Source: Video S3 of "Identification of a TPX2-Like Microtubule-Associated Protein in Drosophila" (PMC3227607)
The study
The author characterises the Drosophila protein Ssp1/Mei-38, called D-TPX2 here, using RNAi and live imaging in S2 cells, and test-tube assays with purified protein.

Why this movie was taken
It is a cell-free in vitro microtubule polymerisation assay, meant to follow single dynamic microtubules in the presence of the protein. Microtubule seeds made with GMP-CPP were attached to a glass surface, then unlabelled tubulin, Rhodamine-labelled tubulin and purified full-length D-TPX2 tagged with monomeric GFP (made in insect cells with baculovirus) were added. Red is Rhodamine-tubulin; green is mGFP-D-TPX2; overlap looks yellow. The matching figure panel used 9 µM Rhodamine-labelled tubulin and 400 nM mGFP-D-TPX2; the movie is probably the same experiment, but this is not stated. Single merged panel, spinning-disk confocal, 25°C. The printed clock runs from 0 to 597 s over 200 frames, so about 3 s per frame. No scale bar is visible in the first or last frame.

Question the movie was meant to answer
Where is the green signal relative to the microtubules, and how do both change as individual microtubules change in length?

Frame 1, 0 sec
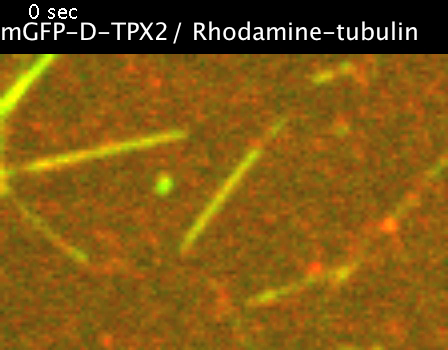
Purified tubulin is assembling here without cells, motors or other spindle proteins, so any change in microtubule behaviour has to come from tubulin itself and D-TPX2. GMP-CPP seeds hydrolyse their nucleotide very slowly and stay stable, giving tubulin a template to extend. The GTP-tubulin added at their ends hydrolyses after incorporation, so those extensions can grow, switch to shrinkage (catastrophe) and sometimes recover (rescue), usually more actively at the plus end. Vertebrate TPX2 binds the lattice and promotes nucleation and stability; the experiment asks where the fly protein sits and whether it moves with a changing end or stays on the polymer.

At time zero, mGFP-D-TPX2 already coats several microtubules along most of their length, overlapping rhodamine-tubulin rather than sitting only at tips. The coat is uneven: the central filament has a strongly decorated stretch, then a weak gap and a fainter segment in line with it. That could be a seed with a newer extension, patchy binding or two filaments end to end. The thick, very bright filament is probably a bundle, and the isolated GFP-rich spot an aggregate or a very short polymer. Free rhodamine-tubulin raises the background, so thin extensions may be missed. One frame cannot show which ends are growing.

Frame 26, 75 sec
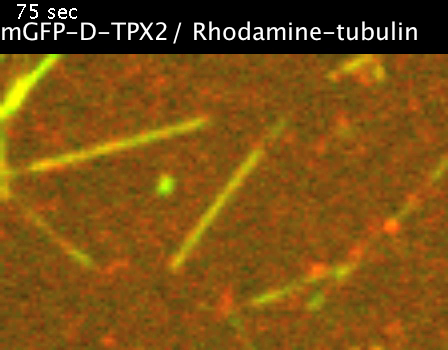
Several microtubules are growing at once, and each extension picks up D-TPX2 as it forms. The central filament has lengthened by roughly a sixth at its lower end, in a gradual advance with no visible shrinkage, while its opposite end stayed put and the weak gap stayed unfilled. Such one-sided growth suggests the advancing end is the plus end, though polarity is not marked. The filament to its left lengthened at its free end by about a tenth and swung slightly, as expected if its extension is loose from the glass. At upper right, one filament grows toward the field edge while its other end lost a short coated stretch between 24 and 27 sec, so both ends of a microtubule can be dynamic here. A neighbour enters from the edge by about 45 sec, and a D-TPX2-rich rod emerges below the curved filament.

mGFP-D-TPX2 covers the new polymer almost out to the tip, with no comet-like enrichment. Binding sites on fresh lattice therefore probably fill within several seconds from the soluble pool. Vertebrate TPX2 prefers growing ends in purified assays (PMC5679754), a preference not seen here. The coat has not stopped elongation, but without a no-protein control, stabilisation cannot be judged.

The thick bundle has a broader, tubulin-rich stretch, probably another microtubule growing along it.

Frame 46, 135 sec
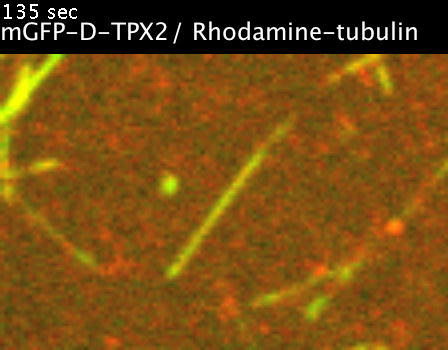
The left filament has undergone catastrophe. Its free end held at nearly full length until about 96 sec, then shrank continuously, losing more than four-fifths of its length by 135 sec without a visible pause or rescue. This far outpaces its earlier growth, as expected when the GTP cap is lost and GDP-lattice protofilaments peel apart. A D-TPX2 coat along the lattice therefore does not make this polymer immune to depolymerisation, though it may still change how often catastrophe occurs.

mGFP-D-TPX2 disappears with the tubulin, leaving no trail on the glass and no clear build-up at the retreating tip. The protein probably dissociates as its lattice is lost. The remaining stub stays coated; it may contain the stable seed.

Other ends behave independently. The central filament's lower end still advances but has slowed to about a third of its early rate. Its weak gap persists: tubulin signal runs through it at the level of the faint segment beyond, while D-TPX2 there is only about a quarter as strong, so the polymer is probably continuous and locally poor in D-TPX2. Both upper-right filaments and the rod below the curved filament elongate. The thick bundle now shows a diverging arm whose tip advances steadily, supporting growth of another microtubule along it.

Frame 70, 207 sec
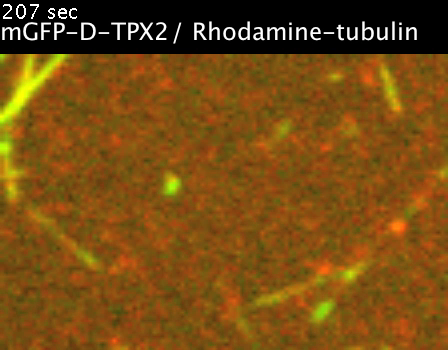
The central microtubule has now undergone catastrophe too, losing all its bright polymer. Its lower end held until about 147 sec, then retreated steadily for roughly 40 seconds with no rescue, more than ten times faster than it had grown and fitting the uncapped GDP-lattice peeling described earlier. The lattice stays coated with D-TPX2 up to the retreating tip, without clear accumulation there.

A faint D-TPX2-positive piece survives at the opposite end. It is probably the GMP-CPP seed, which would make the bright stretch its dynamic extension. The D-TPX2-poor gap beside it still carries tubulin after the collapse, so it probably belongs to the stable polymer. Shrinkage stopped just past it, and weak tubulin signal is already returning there by 207 sec.

The left filament's stub, which I suggested held the seed, mostly vanished by 147 sec; a coated base crossing the bundle's lower branch remains and probably contains the seed. At upper right, one filament collapsed to a small coated remnant while its neighbour kept growing. Catastrophe therefore strikes coated microtubules individually, not through a shared drop in tubulin supply. Within the bundle, the broad tubulin-rich stretch was lost between 186 and 189 sec as the bundle straightened, so one member probably collapsed or let go; the arm persists.

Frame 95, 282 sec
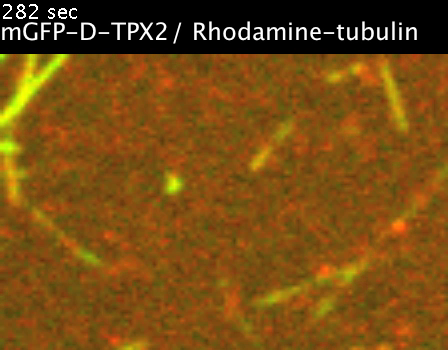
The central microtubule is being rebuilt from the piece that survived its collapse. That remnant has roughly doubled in length, with its lower end advancing gradually while the opposite end stays put. Growth again runs toward the side that lengthened before, which strengthens the idea that the remnant is the GMP-CPP seed and this is its plus end. Because shrinkage had apparently reached the seed, this is probably regrowth from a stable template rather than rescue mid-lattice.

D-TPX2 coats the extension after it forms, without a tip comet. Tubulin was clear just beyond the seed by about 210 sec, but D-TPX2 approached its full level there only 20 to 30 seconds later, so binding may lag polymerisation. The new stretch has more rhodamine-tubulin relative to D-TPX2 than the remnant, probably because the seed was made from a different tubulin mix or binds more D-TPX2.

The left filament's base sent out a short coated extension between about 246 and 276 sec and lost it again by 282 sec, an early catastrophe. At upper right, the collapsed filament's remnant extends by about 246 sec, and its neighbour continues to lengthen. The D-TPX2-rich rod below the curved filament collapsed between 213 and 219 sec, then regrew from the same upper end, so it too shows dynamic instability.

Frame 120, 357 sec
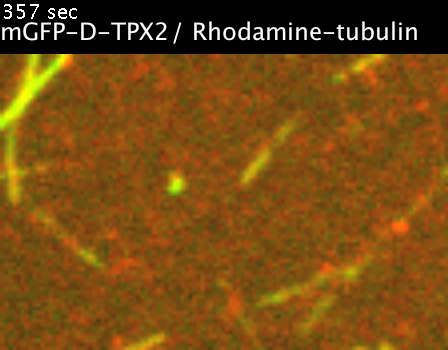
The long upper-right microtubule, the neighbour that had kept growing, has now undergone catastrophe. Its lower end was still creeping outward until about 333 sec. It then lost roughly half its visible length by 345 sec and all of it by 357 sec, undoing minutes of growth in under half a minute. D-TPX2 coated what remained at 345 sec without collecting at the retreating tip, so the coat again failed to prevent collapse. No remnant is left in view, so its seed probably lies beyond the field edge.

Beside it, the microtubule that collapsed earlier has rebuilt as far as the field edge. Its opposite end also creeps outward, several times more slowly, as expected of a minus end. The central one continues its slow one-sided regrowth, gaining about a quarter. Its seed–extension junction stays put while the lower tip advances.

The rod below the curved filament roughly doubles, always away from its fixed upper end, and another microtubule at the bottom edge lengthens, so soluble tubulin is not limiting. The left filament starts growing again from its base by about 335 sec. A D-TPX2-rich stub that had entered beside the bundle's lower branch retreats out of view between about 291 and 306 sec. D-TPX2 covers the extensions without a tip comet.

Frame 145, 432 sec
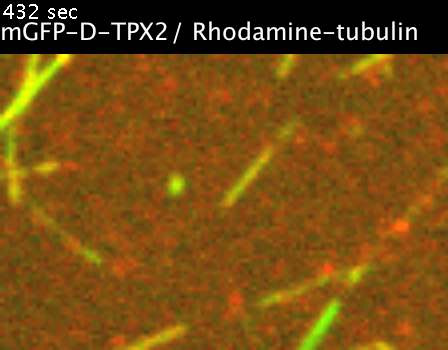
Growth dominates this interval. The central microtubule extends only from its lower end, by roughly a third of its total length, while the far end and the junction stay nearly fixed, further support for a seed with a plus-end extension. The bottom-edge filament lengthens, and so does the left filament, which is rebuilding from its base across the bundle's lower branch along its original line. D-TPX2 coats each out to near the tip without a comet. A separate coated microtubule grows in from the top edge from about 370 sec. By 432 sec a short stub also reappears on the line of the long upper-right microtubule, probably regrowing from its out-of-view seed.

The clearest loss is at the slow-growing end of the rebuilt upper-right filament, whose coated stretch shrank back to the remnant between 357 and 366 sec while the opposite extension survived. The two ends of one microtubule therefore switch independently.

The rod below the curved filament keeps lengthening from its fixed upper end and passes out of view by about 400 sec. It becomes strongly D-TPX2-rich without a matching rise in tubulin, and its brightness flickers between frames. Added D-TPX2 binding could explain the rise; a loose free end moving through focus could explain the flicker but not the steady lengthening.

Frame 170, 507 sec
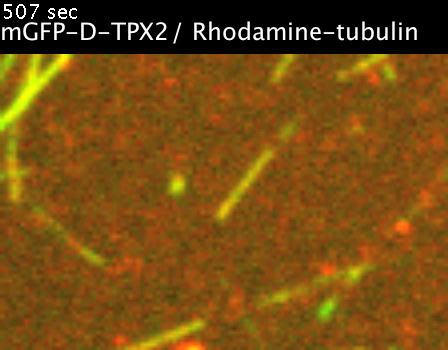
Catastrophe and slow growth again run side by side. The left filament, regrown from its base across the bundle's lower branch, kept nearly its full new length to about 471 sec, then lost almost all its projecting polymer by 483 sec, taking its D-TPX2 coat with it. This is its third loss of an extension at the same base, further support for a stable seed there. Meanwhile the central microtubule lengthened by about a fifth, slowing toward the end and still only from its lower end. The bottom-edge and top-edge filaments also extended, each coated to near the tip.

The D-TPX2-rich rod below the curved filament flickered in brightness but stayed extended until about 498 sec. Its free end then retreated progressively toward the fixed upper end, leaving only a short piece by 507 sec. Retreat from one end at the speed of the other collapses fits catastrophe, not a segment swinging out of focus, and shows that even an unusually heavy D-TPX2 coat does not prevent it.

A rhodamine-rich clump landed at the bottom edge by 492 sec. Its core also carries GFP signal, from bound D-TPX2 or from the very bright rhodamine. The smaller tubulin spots carry little D-TPX2, which therefore probably favours assembled lattice over most tubulin aggregates.

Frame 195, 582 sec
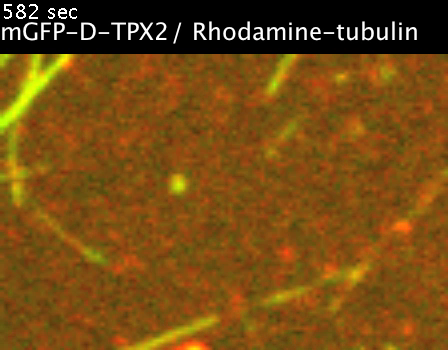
The central microtubule has gone through a second catastrophe, completing two cycles of growth and collapse. Its lower end had lost about a third of the bright extension by 519 sec and all of it by 531 sec, erasing about five minutes of regrowth in under half a minute. Shrinkage again stopped at the same faint D-TPX2-positive piece, strong support for it being the GMP-CPP seed. From about 567 sec tubulin returns just beyond its lower end, followed by D-TPX2, so a third regrowth is probably starting.

The rebuilt upper-right microtubule also collapsed, by 519 sec, leaving only a small coated remnant, and its regrown neighbour stub shortened near 573 sec. The rod below the curved filament finished its collapse by 513 sec; from about 555 sec a faint piece lengthens from the same fixed end, a third cycle.

Meanwhile the bottom-edge and top-edge microtubules keep growing. Near the top-edge tip, D-TPX2 builds to about twice the level on older lattice by the last frames here, with no comparable rise in tubulin. That is the clearest local enrichment so far, but it appears on one filament only and may not be end-tracking. D-TPX2 thus occupies growing and shrinking lattice alike; without a no-protein control, its effect on catastrophe frequency stays unknown.

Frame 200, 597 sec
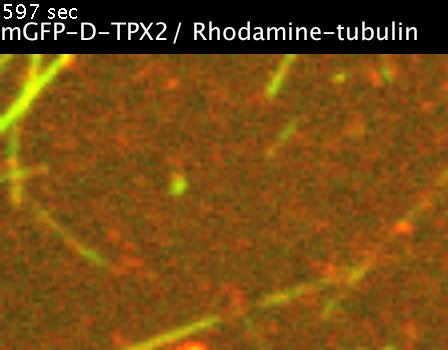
No long microtubule undergoes catastrophe in these last 15 seconds, and changes at the ends are mostly within frame-to-frame flicker. That fits the slow growth seen before: a few seconds add little polymer, whereas a collapse would be obvious. The bottom-edge microtubule remains coated to near its tip without enrichment there. The top-edge one keeps its D-TPX2-rich stretch just behind the tip, so local accumulation on growing polymer is possible even though most growing ends never show it.

The central microtubule's probable GMP-CPP seed persists. The weak signal beyond its lower end stays in line with it and now carries D-TPX2 as well as tubulin, which suggests a third round of regrowth, but its outer limit has not clearly advanced. The left filament's base shows a short coated projection where it had extended before, probably another regrowth from the same seed.

The D-TPX2-positive piece below the curved filament fades and returns within seconds but is longer than when it reappeared, so it is probably regrowing with its free end moving through focus. Overall, D-TPX2 behaves mainly as a lattice binder whose distribution follows polymer gain and loss.

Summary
Purified tubulin extends stable GMP-CPP seeds here, and each extension switches between slow growth and catastrophe, shrinking more than ten times faster than it grew, while mGFP-D-TPX2 coats its lattice. The central microtubule shows the cycle best. It grew from its lower end until about 147 s, then lost its bright extension by about 190 s, leaving a faint D-TPX2-positive piece that is probably the seed. Regrowth began within about 20 s and ran to about 507 s, always on the same side, probably the plus end. It collapsed to the same piece by 531 s, and a third regrowth was probably starting by 597 s.

The left filament collapsed by about 141 s, then regrew from its base and collapsed again at 282 s and 483 s. The long upper-right microtubule was lost between 333 and 357 s and its neighbour at about 165 s and by 519 s. The rod below the curved filament collapsed at about 216 and 507 s. The bottom-edge and top-edge microtubules kept growing meanwhile, so each polymer switched independently rather than through a shared fall in tubulin.

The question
D-TPX2 lies along the lattice, unevenly but almost out to the tips, with no comet at most growing ends. The exception is the top-edge microtubule, where D-TPX2 near the tip reached about twice its level on older lattice after about 570 s. New polymer becomes coated after it forms: on the first stretch of central regrowth, tubulin preceded the full coat by 20 to 30 s. During shrinkage the coat leaves with the tubulin, with no clear build-up at the retreating end and no trail (left filament at 135 s, central at 168 and 519 s).

The movie answers location and co-movement clearly at this resolution. It answers binding kinetics only partly, because 3 s frames and soluble background could hide brief tip enrichment or turnover. Without a no-protein control, it cannot show whether D-TPX2 alters dynamics. Vertebrate TPX2 prefers growing ends and reduces catastrophe in purified assays (PMC5679754); the general end preference is not evident here.

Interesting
First, a D-TPX2-poor gap separates the central seed from its extension throughout the movie, with only a quarter to two-fifths of the seed's D-TPX2 signal but similar tubulin. It outlasts both collapses, and similar gaps mark the left and upper-right filaments. It may be a part of the stable polymer that binds D-TPX2 poorly. I am confident it is there but unsure why; separately labelled seeds imaged in TIRF would help.

Second, the D-TPX2-rich bundle persists while single filaments collapse. A microtubule grew along it and diverged as an arm, reaching the field edge by about 207 s, yet a tubulin-rich stretch was lost between 186 and 189 s as the bundle straightened. D-TPX2 might crosslink microtubules, but the bundle could also contain many seeds, and it does lose members. My confidence is low; varying D-TPX2 concentration, with a no-protein control, would test it.

Third, coated extensions lost nearly all their polymer in every collapse followed, about a dozen, with no clear mid-lattice rescue, including on the heavily coated rod. At this dose D-TPX2 may promote rescue little. My confidence is moderate; measuring rescue frequency across D-TPX2 doses in many kymographs would settle it.

